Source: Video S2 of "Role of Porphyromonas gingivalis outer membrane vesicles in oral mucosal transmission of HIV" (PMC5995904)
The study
The authors mix HIV-1 with outer membrane vesicles, small spheres shed by the oral bacterium Porphyromonas gingivalis, add the mixture to cultured human oral keratinocytes (HOKs, epithelial cells not normally permissive to HIV), and test what the vesicles do to the handling of the virus by these cells.

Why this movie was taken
It is the drug-treated counterpart of a live movie made without drug. The HOKs are exposed to HIV-vesicle complexes in the presence of dynasore (35 µM), an inhibitor of clathrin-dependent endocytosis. Vesicles from P. gingivalis strain 33277 are labelled with Alexa Fluor 594 (red); HIV-1 NL4.3 carries Vpr-GFP (green); overlap would look yellow. The grey image is transmitted light and shows the cells. Single panel, live confocal imaging, 40x oil objective, 37 °C. The methods give 10 s between images; no clock or scale bar is visible in the first and last frames.

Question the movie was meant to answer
Where are the red and green signals relative to the cells over time when dynasore is present, and does any signal appear inside the cells?

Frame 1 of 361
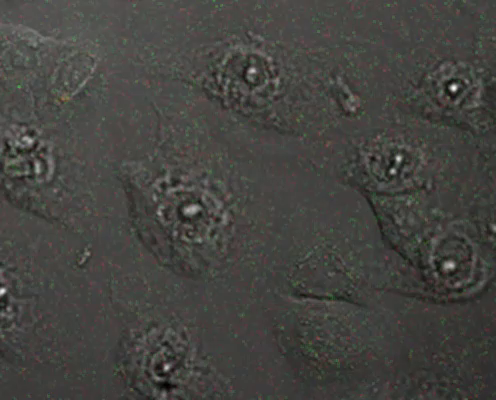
Human oral keratinocytes are being offered HIV-1 riding with bacterial vesicles while one of their main uptake routes is blocked. Vesicles of this kind carry adhesins and proteases that, in other work, help them bind and enter epithelial cells; here they might carry in a virus these cells normally admit poorly. Uptake through clathrin-coated pits needs the GTPase dynamin to cut each pit from the plasma membrane. Dynasore inhibits dynamin, so bound cargo should stall at the surface. Because dynamin also serves caveolar uptake and dynasore disturbs membrane cholesterol (PMC4396812), a block would not implicate clathrin alone, and macropinocytosis could continue.

The keratinocytes are attached and well spread, with thin lamellae, granular organelles crowded around the nuclei and prominent nucleoli, so they look viable. Neither Alexa 594-labelled vesicles nor Vpr-GFP virus has clearly accumulated. Faint specks lie over cells and gaps, and many may be detector noise, but those in the Vpr-GFP channel are denser over the pale pair, their granular neighbour and the cell with the oval nucleus than over the gaps; cell autofluorescence would do that as readily as virus. One small spot beside the oval nucleus carries both signals, and could be a virus-vesicle complex, autofluorescence or debris. A single transmitted-light overlay cannot show whether it lies on the membrane or inside, so internalization is not established at this starting point.

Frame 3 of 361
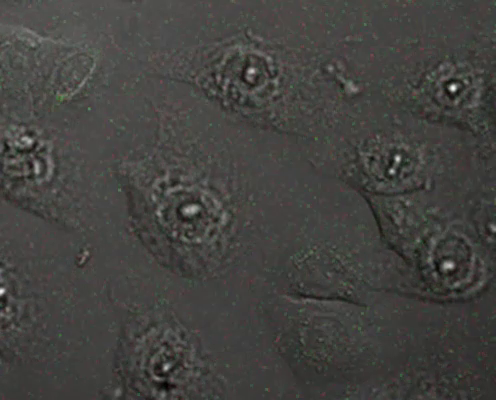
Over these roughly 20 seconds the keratinocytes show no detectable uptake: neither Vpr-GFP virus nor labelled vesicles gather at cell margins or among the perinuclear organelles, and the cells keep their spread shape. That says little about dynasore yet, because in other cells a single clathrin-coated pit commonly takes about 30 to 90 seconds to form and pinch off, so even untreated cells might show nothing this soon.

The spot beside the oval nucleus stays in place, so it is probably a real object rather than detector noise. It now gives mostly Vpr-GFP-channel signal, with little from the vesicle label, which weakens the earlier reading of a virus-vesicle complex. Virus separating from a vesicle is one possibility, but a small focus change or noise in so dim a spot would look the same. The scattered specks thin out over cells and gaps alike, which argues against cells having taken them up.

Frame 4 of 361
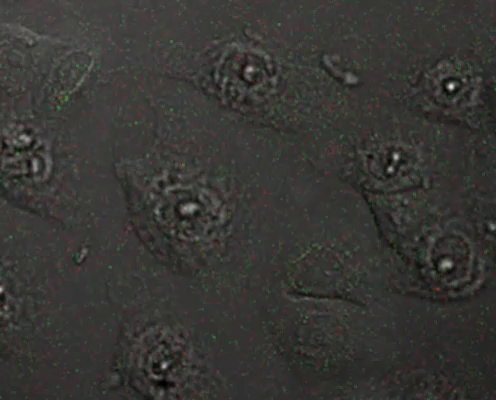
The keratinocytes still show no resolvable uptake after another 10 seconds, but one vesicle-label spot is now visible over the thin cytoplasm between the nucleus and the outer margin of one cell. It has no obvious Vpr-GFP partner, so if real it may be a vesicle or clump without detectable virus. It could have just settled on the membrane, where dynasore would be expected to hold cargo that needs dynamin, but one frame cannot separate landing from noise or a focus change. Cell margins fade and organelle contrast shifts in several cells at once, which suggests a focus change rather than retraction.

The signal beside the oval nucleus breaks into a loose cluster of specks, mainly Vpr-GFP with some vesicle label again. That return makes the virus-vesicle separation I suggested earlier less likely; fluctuating detection of a dim object fits better. The cluster has not moved deeper toward a cell centre, and its depth remains unknown.

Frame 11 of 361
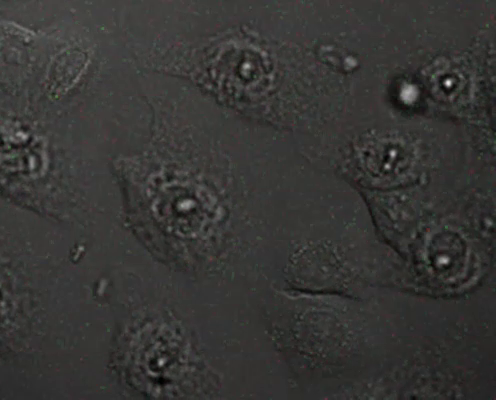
The keratinocytes still show no detectable uptake about 100 seconds into the recording. That is long enough for a clathrin-coated pit to form and pinch off, but it is weak evidence for a dynasore block, because no clear population of bound vesicles or virus is waiting at the cell surface. Delivery or binding may still be limiting, or single particles may be too dim to detect.

The vesicle-label spot over the thin cytoplasm does not persist, so stable binding there now looks unlikely; noise or a passing particle fits better. The Vpr-GFP cluster beside the oval nucleus dwindles to a few specks without moving inward. Because specks fade over cells and gaps alike, cellular degradation is a poor explanation.

Cell margins are clear again and nuclei hold their places, supporting a focus change rather than retraction earlier. A rounded, unlabelled body appears over one cell, then near another within about 10 seconds, too fast for crawling; it is probably a loose cell fragment or debris drifting in the medium.

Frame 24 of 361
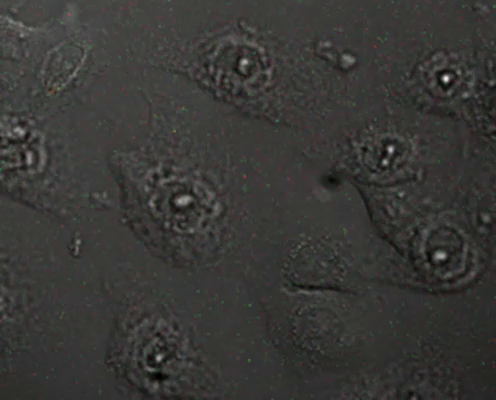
The keratinocytes still show no resolvable uptake nearly four minutes in, long enough for several rounds of coated-pit formation in untreated cells. Neither vesicles nor Vpr-GFP virus build up at margins or around nuclei, so the cells lack both the internal signal expected from entry and the surface backlog expected if dynasore were stalling plentiful bound cargo. Sparse binding or undetectably dim particles remain as likely as an endocytic block.

The spot at one end of the oval nucleus gives both signals again in the same place. Its recovery means the dwindling I described earlier was probably fluctuating detection rather than loss. Staying put fits a complex held at the membrane, but also a trapped endosome or broadband autofluorescence.

The cells keep their outlines and nucleoli, with no sign of acute drug toxicity. Small unlabelled bodies cross between them faster than keratinocytes crawl, so the medium is probably carrying loose fragments past.

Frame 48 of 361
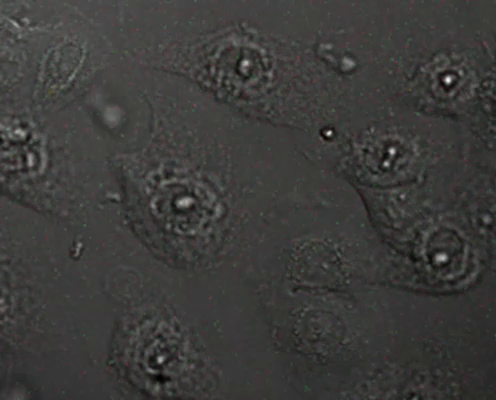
About eight minutes in, the keratinocytes still show no resolvable uptake, and neither vesicle label nor Vpr-GFP builds up at margins or among perinuclear organelles. With so little bound cargo visible, the result remains uninformative about whether dynasore is holding particles at the membrane. The dual-label signal at the end of the oval nucleus is again present but diffuse and dim. Its fixed place, without spread toward other organelles, fits an immobile complex or autofluorescence better than cargo moving through endosomes.

The cells are still remodelling their edges: between two pale neighbours, the dark contact line thins and partly splits over one to two minutes. Their margins may be sliding or ruffling there, although a small focus change could contribute. Meanwhile, an unlabelled refractile body appears within 40 seconds beside another cell's thin margin and then stays for over three minutes. It has probably settled and stuck, so not all loose material keeps drifting, but without either label it is no evidence of vesicle or virus binding.

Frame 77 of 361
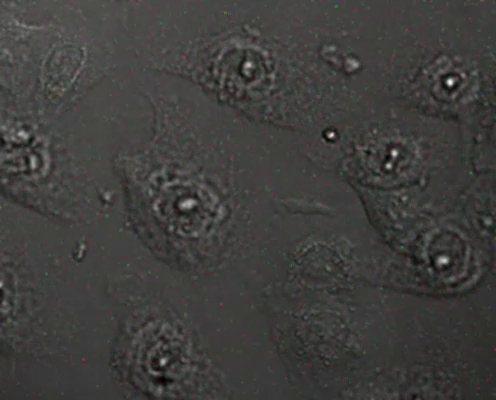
The keratinocytes are still reshaping their edges nearly 13 minutes in, so dynasore has not frozen their surfaces. Between the two pale neighbours, the dark contact line keeps fading until little remains, while nearby nuclei and nucleoli stay sharp. That gradual, local loss makes focus a weaker explanation than I allowed earlier; a ridge or overlapping margin has probably flattened, though membrane fusion cannot be inferred. Above this pair, a thin spindle-shaped fold grows more distinct over several minutes, perhaps a ruffle or the edge of a thin lamella. Actin-driven ruffling can support macropinocytosis in other cells, but no labelled cargo gathers here.

The signal beside the oval nucleus stays in place, alternating between mostly Vpr-GFP and both labels without a lasting trend, so neither trafficking nor separation is supported. Vesicle label and virus still do not accumulate at other margins or inside cells. A small unlabelled particle beside one margin shifts and changes shape, so it is probably loosely tethered debris pivoting in the medium.

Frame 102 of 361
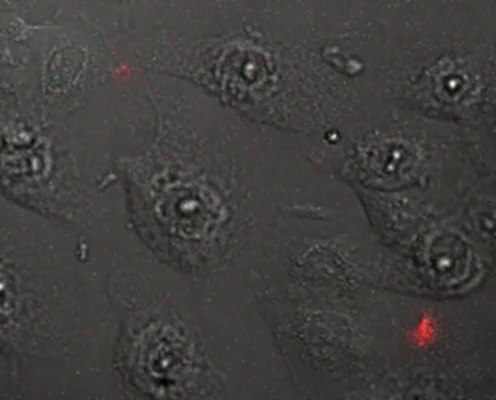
Vesicle material is now reaching the cell layer in quantity for the first time, which supports the earlier suspicion that scarce delivery was limiting. From about 14 minutes, diffuse vesicle label surrounds a small refractile body at the organelle-rich edge of the lowest keratinocyte. Over roughly three minutes it brightens, condenses and shifts off that edge toward the rounded margin of the cell above, mostly in the last 40 seconds. It spans several micrometres, far larger than one vesicle, so it is probably a clump settling into focus from the medium. Uptake would not explain a clump that sharpens as it moves off a cell, though a thin lamella could lie beneath it.

A second, weaker clump emerges later near the pointed process of another keratinocyte. Neither has clear Vpr-GFP signal, so they show vesicle delivery without demonstrable virus; sparse virions could be too dim. No label spreads toward the perinuclear organelles. With dynasore present this fits cargo remaining outside, but contact is too recent, and not clearly established, to credit the drug.

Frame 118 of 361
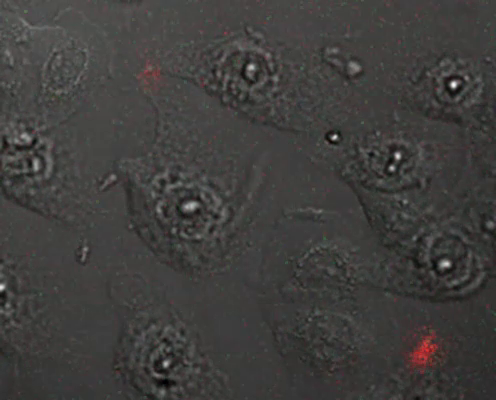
One keratinocyte now sends a membrane fold across its surface, so actin-driven edge activity continues despite dynasore. In the central cell, a curved ridge appears beyond the organelle-rich region at about 19 minutes and moves inward over the next 50 seconds while the nucleus stays in place. This fits a ruffle folding back, probably carried by retrograde actin flow. Ruffles can close into macropinosomes in other cells, but no vacuole or labelled cargo is seen behind this one.

The large vesicle clump briefly brightens, then dims and spreads while moving away from the rounded margin, only partly condensing again. That weakens my settling explanation: it is probably loose or tethered material moving through the focal plane. The weaker clump travels toward the tip of the neighbouring keratinocyte's pointed process and now lies beside it, although attachment is unproven. A third faint patch near the lower pale cell comes and goes. None has clear Vpr-GFP or visibly enters a cell, so vesicle-cell contact may still be the limiting step.

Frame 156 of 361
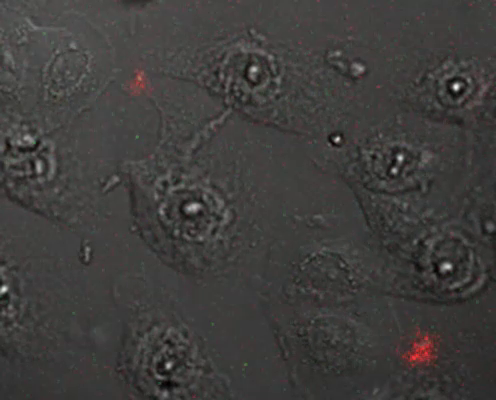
The central keratinocyte is reorganizing its thin lamella at its border with the neighbour above. Over about two to three minutes its ridge swings sideways around the organelle-rich region, thickens into a wavy fold and reaches the neighbour's margin, then largely holds there for two to three more. This corrects my simple inward-flow reading: probably a free edge is retracting, rolling up or ruffling until contact steadies it, though adhesion is unproven. The spindle-shaped fold above the pale pair breaks down meanwhile. Membrane dynamics continue despite dynasore, without labelled cargo in the folds.

The large vesicle clump holds at the edge of the lowest keratinocyte, and the one by the process tip brightens and dims but shifts little, suggesting loose tethering. The third patch moves from below the lower pale cell to lie over it, then disperses and fades. Uptake could do that, but so could drift above the cell or out of focus. Tiny vesicle specks now hold fixed places, one at the upper edge of the cell with the pointed process and another in apparently clear space beyond it, so small deposits are sticking with or without a cell. Vpr-GFP still joins none of this clearly, so viral entry remains unsupported.

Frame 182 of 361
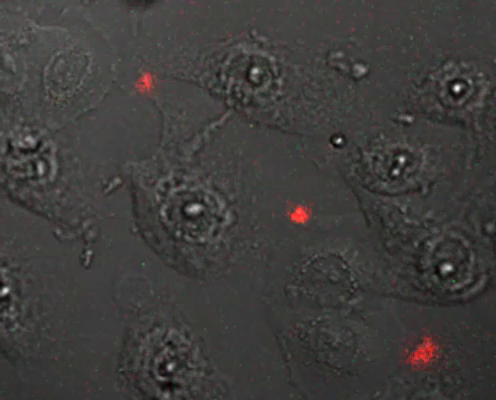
The third vesicle clump probably passes over the pale keratinocytes rather than entering them. Faint vesicle label reappears at the lower edge of the upper pale cell, crosses its nuclear region over about a minute, emerges beyond the far side, and by about 30 minutes is compact and bright in the gap toward the central keratinocyte. Endocytosed cargo would not be expected to cross the nuclear area and leave within minutes, so if this is one clump, its earlier dispersal and fading were drift out of focus, not uptake. The final brightening, within about 40 seconds, fits settling into focus, though a second clump could have arrived.

The other two clumps hold their places, suggesting tethering, and none carries clear Vpr-GFP. A wavy, unlabelled fold or chain of debris now links the left keratinocyte's lower margin to the tethered particle; ruffling is possible. Vesicle label stays outside perinuclear regions, compatible with a dynasore block but equally with contact too loose for entry.

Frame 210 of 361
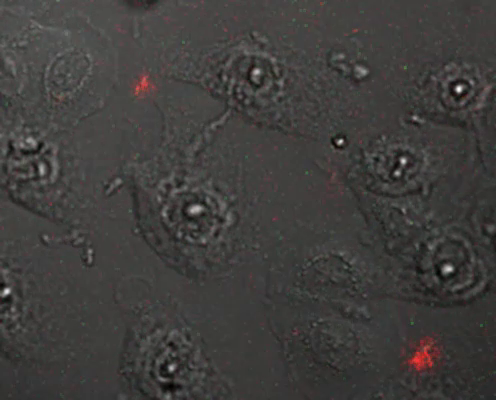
Vesicle clumps are still being carried past the keratinocytes, not steadily taken in, but one small speck has now lodged. The clump beside the central cell fades within about 50 seconds and is gone by 90 seconds, so my settling explanation was wrong: it passed through the focal plane. Bleaching is unlikely because the large clump stays bright, and uptake is unlikely because no label spreads into the neighbouring cells. Another clump appears over the thin cytoplasm near the oval nucleus, then disappears within about 50 seconds, again favouring passage above the cell. Faint vesicle label later shows near the margin below the small dark particle, too weakly to establish binding.

At about 34 minutes a compact vesicle speck appears over the nucleus of the upper right keratinocyte, within 10 to 20 seconds, and is still there. So sudden an arrival fits a particle landing on the cell better than gradual transport inward, but its depth is unknown. The two long-lived clumps hold position, probably tethered, without clear Vpr-GFP. Between the pale cells, a small wrinkled fold sharpens and changes shape, suggesting their contact remains active under dynasore, although debris is possible. Brief vesicle contact may limit entry as much as the drug does.

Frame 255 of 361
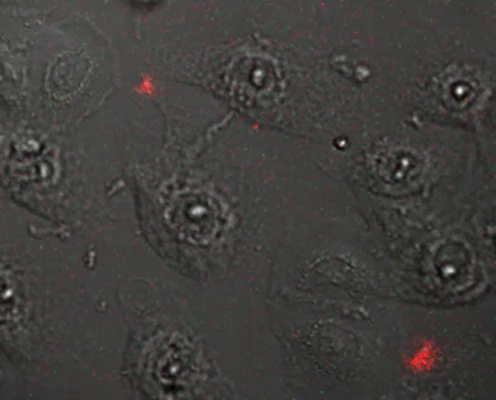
A second keratinocyte now appears to hold a small amount of vesicle material, this time at its edge. A vesicle-label spot appears on the lower margin of the cell with the pointed process at about 38 minutes, within some 10 seconds, then keeps its place for about four minutes. That outlasts a typical coated-pit cycle, so it fits cargo stalled at the membrane by dynasore, but simple adhesion or an already closed, immobile endosome would look the same. The speck over the upper right keratinocyte's nucleus also persists, dimmer. Neither has a clear Vpr-GFP partner.

A clump brightens in the gap below the pointed cell's margin just before the spot appears and may have shed it. The clump itself shifts back and forth, dims and is gone within about four minutes, without label spreading into nearby cells, so passage through the focal plane remains likelier than uptake. Near the left keratinocyte, another small clump comes close to the tethered particle at about 41 minutes and fades, and the wavy strand separates from that particle, weakening the idea of a continuous membrane fold.

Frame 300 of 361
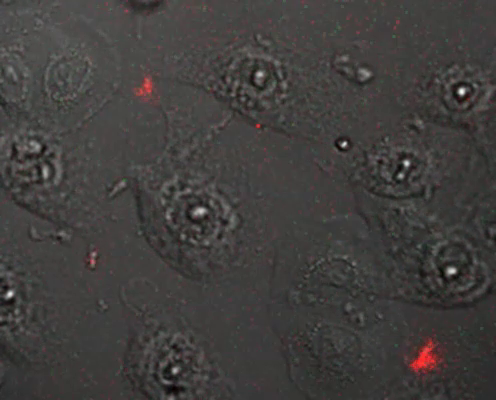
The keratinocyte with the pointed process still holds its vesicle-label spot on the lower margin after seven and a half more minutes, making this the movie's brightest small candidate for surface-bound cargo. It stays put relative to the cell, without moving toward the perinuclear organelles or gaining a clear Vpr-GFP partner; the dimmer speck over the upper right keratinocyte's nucleus is as steady. Dynasore holding them at the membrane would explain this, but so would simple adhesion. Retention clearly does not require a cell: at about 43 minutes vesicle label appears within 10 to 20 seconds on a refractile particle in the gap below the left keratinocyte, some two minutes after a clump passed beside it, and stays. Tiny fixed vesicle specks also keep increasing over cells and apparently clear space alike. The two large clumps hold their places.

The cells keep remodelling. The wavy fold joining the central keratinocyte to its upper neighbour thins and fades, perhaps as the lamella flattens. Between the pale cells, the small wrinkled structure turns and breaks into rounded bodies, mostly midway through the interval. Macropinosomes are conceivable, but without label inside them, blebs or debris fit equally well.

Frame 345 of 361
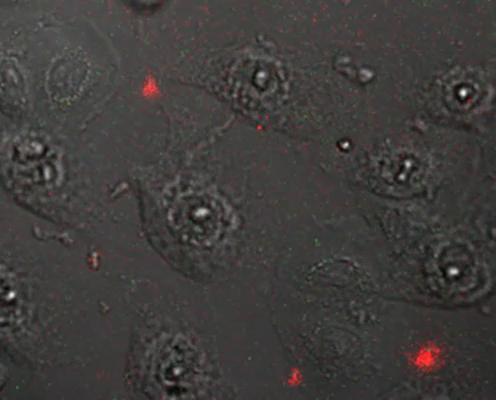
The keratinocyte with the pointed process still holds its vesicle-label spot at nearly 20 minutes, so retention there is stable. Fainter spots flicker beside it on and near the margin, one showing most clearly at about 52 minutes. They come and go at the limit of detection in much the same places, so their dimming is not evidence of uptake or release. A clump crosses the space to the right of this cell within about 20 seconds at 52 minutes, and in the last two minutes another brightens at the lower pale cell's outer edge, so delivery from the medium continues.

The vesicle-label speck over the nucleus of the upper right keratinocyte has now kept its place for 23 minutes. It could be internalized or simply lying on top. Faint signals in both channels dot the oval nucleus's rim and, more weakly, the upper pale cell's nuclear rim; that shared pattern favours autofluorescent granules, though internal complexes are not excluded.

The wavy fold sharpens again into a beaded strand, so its earlier fading was not lasting flattening; it may be a retraction fibre or ruffled edge.

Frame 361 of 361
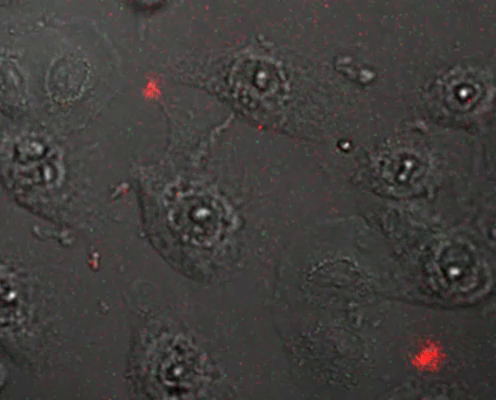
The keratinocytes end the hour under dynasore without clear accumulation of vesicles or virus inside them. The clump at the lower pale cell's outer edge moves inward over that edge and spreads within about 30 seconds, then is gone by 80. No label builds up in the cell afterward, so drift above it and out of focus is likelier than uptake, and this late arrival did not bind stably.

The spot on the pointed cell's lower margin persists past 20 minutes, still without clear Vpr-GFP, and the speck over the upper right keratinocyte's nucleus, longer-lived still, remains at unknown depth. Vesicle label also appears on the refractile particle beside the central cell, again suggesting sticking to debris. A faint spot among that cell's perinuclear organelles is too brief to count as entry.

The cells remain spread, arguing against gross toxicity. The outcome fits a dynasore block, and in other work 30 µM dynasore cut the number of these keratinocytes containing P. gingivalis vesicles by over 95% (PMC4760928). Sparse contact could still contribute, so the drug-free comparison matters.

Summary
Keratinocytes can take up vesicle-borne cargo only after it reaches and binds their membrane. Dynasore inhibits dynamin, which cuts coated pits free, so bound cargo should stall there. For about 14 minutes neither vesicles nor Vpr-GFP virus built up on or in the cells; the only recurring signal was a dim, immobile dual-label spot by the oval nucleus, present throughout. Vesicle clumps then arrived. Two stayed for the rest of the hour, one at the edge of the lowest keratinocyte and one by another cell's pointed process, probably tethered. Others crossed cells or gaps and vanished within minutes, more like drift than uptake. Small vesicle deposits stayed: a speck over the upper right keratinocyte's nucleus from about 34 minutes, a brighter spot on the pointed cell's lower margin from about 38, label on debris from about 43, and a growing number of tiny fixed specks over cells and apparently clear space alike. Vpr-GFP never clearly joined these vesicles. The cells stayed spread and kept remodelling their folds and contacts, so they were not grossly poisoned.

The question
Vesicle signal is sparse at first (frames 1 and 24), then lies mainly in clumps beside cells (frames 118, 210 and 361), with small durable deposits on a cell margin, over one nucleus and on debris (frame 361). Vpr-GFP shows no build-up, and lasting overlap with vesicles is limited to the dim spot by the oval nucleus, which may be autofluorescence. No clear internal accumulation appears in an hour; the speck over the nucleus could be inside or on top, since one overlay cannot tell. In the paper's drug-free movie, bright puncta carrying both labels ring the nuclei of several cells from the first frame and dim over its course; nothing comparable appears here. That contrast fits a dynasore block, as does other work in which 30 µM dynasore cut the number of these keratinocytes containing vesicles by over 95% (PMC4760928). It is one field of each, with unmatched starting loads and unknown imaging settings, and sparse contact could contribute, so this movie alone cannot show that the drug caused it.

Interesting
First, the keratinocytes remodel despite dynasore. The pale pair's contact line is lost between frames 24 and 118, and a fold bridges the central cell and its upper neighbour in frames 210 and 361. The remodelling is fairly certain; that it is actin-driven ruffling, which could leave macropinocytosis available, is a guess. Membrane and actin reporters, fluid-phase dextran and a macropinocytosis inhibitor would test it.

Second, the long-lived vesicle clumps lack clear Vpr-GFP. Vesicle-only clumps also occur in the drug-free movie, beside cells whose perinuclear puncta do show Vpr-GFP. Perhaps most vesicles carry no virus, or single virions are too dim until cells concentrate them. I am confident of the missing signal, not its cause. Imaging the mixture on glass, with p24 staining, would measure co-occurrence.

Third, vesicles stick to more than cells. Two particles between cells are unlabelled in frame 118 but carry vesicle label in frame 361; one gained it within about 20 seconds, soon after a clump passed. Debris and the substrate may capture vesicles and lower the dose reaching cells; I am fairly sure of sticking, less sure that it matters for dose. Washed cultures, cell-free controls and z-stacks would test this.

